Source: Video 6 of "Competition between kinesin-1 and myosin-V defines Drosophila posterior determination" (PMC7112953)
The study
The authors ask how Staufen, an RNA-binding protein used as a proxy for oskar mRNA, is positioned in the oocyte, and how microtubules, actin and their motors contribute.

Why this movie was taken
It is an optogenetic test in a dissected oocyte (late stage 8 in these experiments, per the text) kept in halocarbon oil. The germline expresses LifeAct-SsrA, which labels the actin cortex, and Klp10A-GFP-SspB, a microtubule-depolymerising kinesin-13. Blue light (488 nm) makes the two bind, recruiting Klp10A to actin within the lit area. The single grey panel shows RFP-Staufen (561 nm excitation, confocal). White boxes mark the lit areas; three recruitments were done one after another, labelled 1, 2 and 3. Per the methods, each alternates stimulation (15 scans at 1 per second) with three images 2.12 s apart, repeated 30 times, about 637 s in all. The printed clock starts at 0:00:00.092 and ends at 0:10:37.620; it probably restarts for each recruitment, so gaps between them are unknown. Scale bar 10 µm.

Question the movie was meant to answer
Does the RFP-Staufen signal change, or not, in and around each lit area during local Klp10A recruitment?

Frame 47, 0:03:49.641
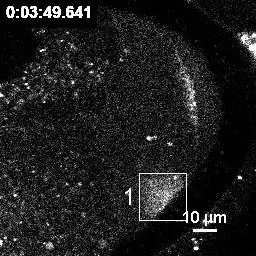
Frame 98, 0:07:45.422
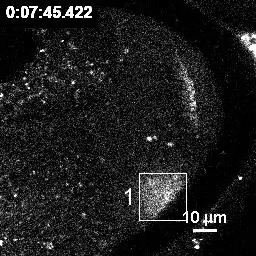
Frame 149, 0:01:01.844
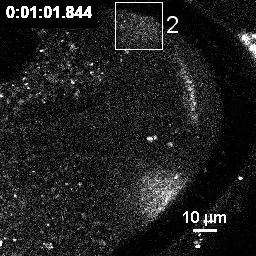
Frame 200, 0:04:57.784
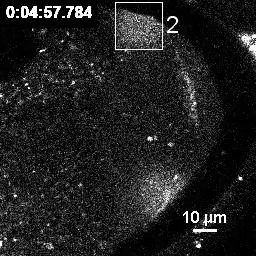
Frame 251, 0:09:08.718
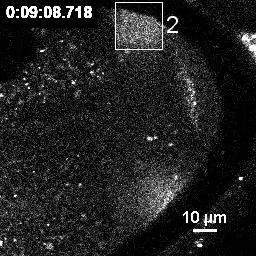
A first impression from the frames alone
RFP-channel signal rises diffusely in every lit area, near the cortex or away from it, with no matching loss nearby. Seen: each lit area brightens within about a minute, fastest over the first 3 min, then approaches a plateau. The lit follicle band in area 1 stays dark. Area 3 rises as readily as the lateral sites, with no clusters or filaments, and the ooplasm around it brightens slightly rather than emptying. The notes measured an in-plane oocyte total up by about half over the last two recruitments. Inference: capture by cortical actin cannot supply this box-filling gain. Either blue light makes red-emitting product from germline GFP, or Staufen is retained on the cytoplasmic actin mesh and resupplied from other depths. This matters because the rise is the main readout of the assay.

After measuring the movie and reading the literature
Red glow fills lit boxes without visible loss
In one fly egg cell, the red signal meant to show Staufen rose about four-fold throughout all three blue-lit boxes with no matching loss seen in the imaged plane, and the added signal did not dim under imaging light as the tagged Staufen elsewhere did, so whether it is all gathered Staufen remains open.

The assay asks whether removing microtubules locally lets Staufen collect at the oocyte cortex. In Video 6 the red signal rises four-fold or more in 3 of 3 lit boxes of one oocyte, with time constants of 125-145 s. It fills each box, with no strong cortical line; the central box responds as readily as the lateral ones, and lit follicle tissue stays dark. The observation is confirmed.

The test that would settle its cause, the same light on a Klp10A-GFP oocyte without RFP-Staufen, was not done. The nearest control speaks against a GFP photoproduct: after colcemid, with Klp10A-GFP present, the signal rises only to ~1.1 (N=24). The first reader overlooked it.

The filled shape has an ordinary account. Video 1 shows blue light sending Klp10A-GFP onto filaments throughout the ooplasm, and a cytoplasmic actin mesh is known in such oocytes. Figure 4E also plots an interior rise. Videos 4 and 5, one other oocyte, show the fill plus a clear cortical line.

Supply is less clear. While box 1 quadrupled, two of three unlit oocyte sites dimmed no more than nurse cells (about 26%); the third lost 34%. During recruitments 2 and 3 the in-plane signal climbed 43%. After light-off, box 1 spread at only ~0.0035 µm2/s (one rough fit); diffusion that slow should leave a dark ring if it supplied the box, and none is seen. Transport or supply from other depths is untested. In Video 5 the ooplasm lost more than nurse cells (41-42% against 31-33%), which hints at real depletion there.

Dimming gives a clue to identity. Each imaging burst dims nurse cells and the Staufen crescent by about 3%, with recovery before the next. Boxes lit earlier and now dark dim 0.35-0.93%; after subtracting baseline, the added signal shows none in 3 of 3 measurements. Several results limit this. Box 1 late in its own run dimmed 2.1±0.7%, its halo 3.1±0.6%, and Video 5's interior gain 2.7±0.8%, as RFP would. Bright, never-lit oocyte puncta hardly dim either.

Seen: a box-filling rise, no clear in-plane loss, slow spread, and missing dimming in dark boxes. Untested: what the added signal is. I put retained Staufen at about 45% and a light-made red product as main source in this oocyte at about 35%. GFP reddening is known, though one study saw none from 488 nm alone. The paper's general claim, resting on 24-27 oocytes or samples per group, is not overturned by one compressed 8-bit movie. Figure 4 supplement 2 was read by legend only.

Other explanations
1. Blue-light-made red product, probably of Klp10A-GFP (about 35% as the main source in this oocyte). For: missing dimming in 3 of 3 dark-box measurements; no matching loss; GFP reddening is known, including mCD8-GFP in fly brain. Against: colcemid control; Video 2 box falls (though a small product could hide under brighter TagRFP); no red EGFP from 488 nm alone in one study; product on soluble Klp10A should disperse once iLID releases, yet D~0.0035 µm2/s; box 1 late in its own run dims 2.1±0.7%, and its halo 3.1±0.6%; Video 5 interior dims like RFP.

2. Staufen carried directly by Klp10A-GFP (about 5%). Against: colcemid control; predicts RFP-like dimming.

3. Blue light changing RFP itself (about 10%, including a Klp10A-dependent change of RFP surroundings that removes the dimming). Against simple activation: no-Klp10A control, N=27, falls to ~0.9. The bright never-lit oocyte puncta that hardly dim show that dimming is not universal in the oocyte; whether they hold RFP is unknown.

4. Display, focus or laser artefact as cause of the rise (<5%). The rise is box-locked, seen 3 of 3 times and unsaturated; the step between recruitments is only ~3 grey levels. Laser drift alone would dim boxes as well.

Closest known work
Nearest: PMC7112953 (source, opened): same rise in the same experiment, read as cortical Staufen capture, interior gain plotted. Left as new: the in-plane mass balance, slow spread and missing RFP-like dimming in this one oocyte.
PMC2034408 (opened): uniform actin mesh in oocyte cytoplasm from stage 5, absent from nurse cells; accounts for box-filling recruitment; no optogenetics.
PMC4575167 (opened): blue light turns GCaMP, and mCD8-GFP in fly brain, red; mercury lamp, not ovary.
PMC7405548 (opened): EGFP red products in vitro, low-oxygen forms stable for tens of minutes.
PMC4493561 (opened): GFP photoconversion in Drosophila cells with 405 nm; none with 488 nm alone, so evidence against.
PMC13692671 (opened; later preprint): slow oskar RNP diffusion and cortical exchange; passages read do not treat this gain.
PMC4169462 (abstract opening only): photoswitching misleads FRAP.

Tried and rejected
1. Does the rise stop whenever blue light is off? Raw signal does not rise in the 4-s burst, but after correction for RFP dimming it does; the correction assumes what is to be tested. Inconclusive.
2. Detector gain change between recruitments: variance/mean fell ~22 to ~20, so no gain increase; step unexplained.
3. Brightness or clipping as cause of missing dimming: not supported, nurse-cell bins from 20 to 128 grey levels dim alike in runs 2-3.
4. Measurements against or neutral to the photoproduct: box 1 late in its own run 2.1±0.7% dimming; box-1 halo 3.1±0.6%; one patch straddling box 1's left side 3.1%; Video 5 interior 2.7±0.8%; never-lit bright oocyte puncta hardly dim; unlit 25x22-px patches scatter by SD 1.1%, some near zero.
5. Follicle spots as non-RFP reference: too noisy.
6. Not possible here: spectrum, z-stack, RFP-free control, raw data.

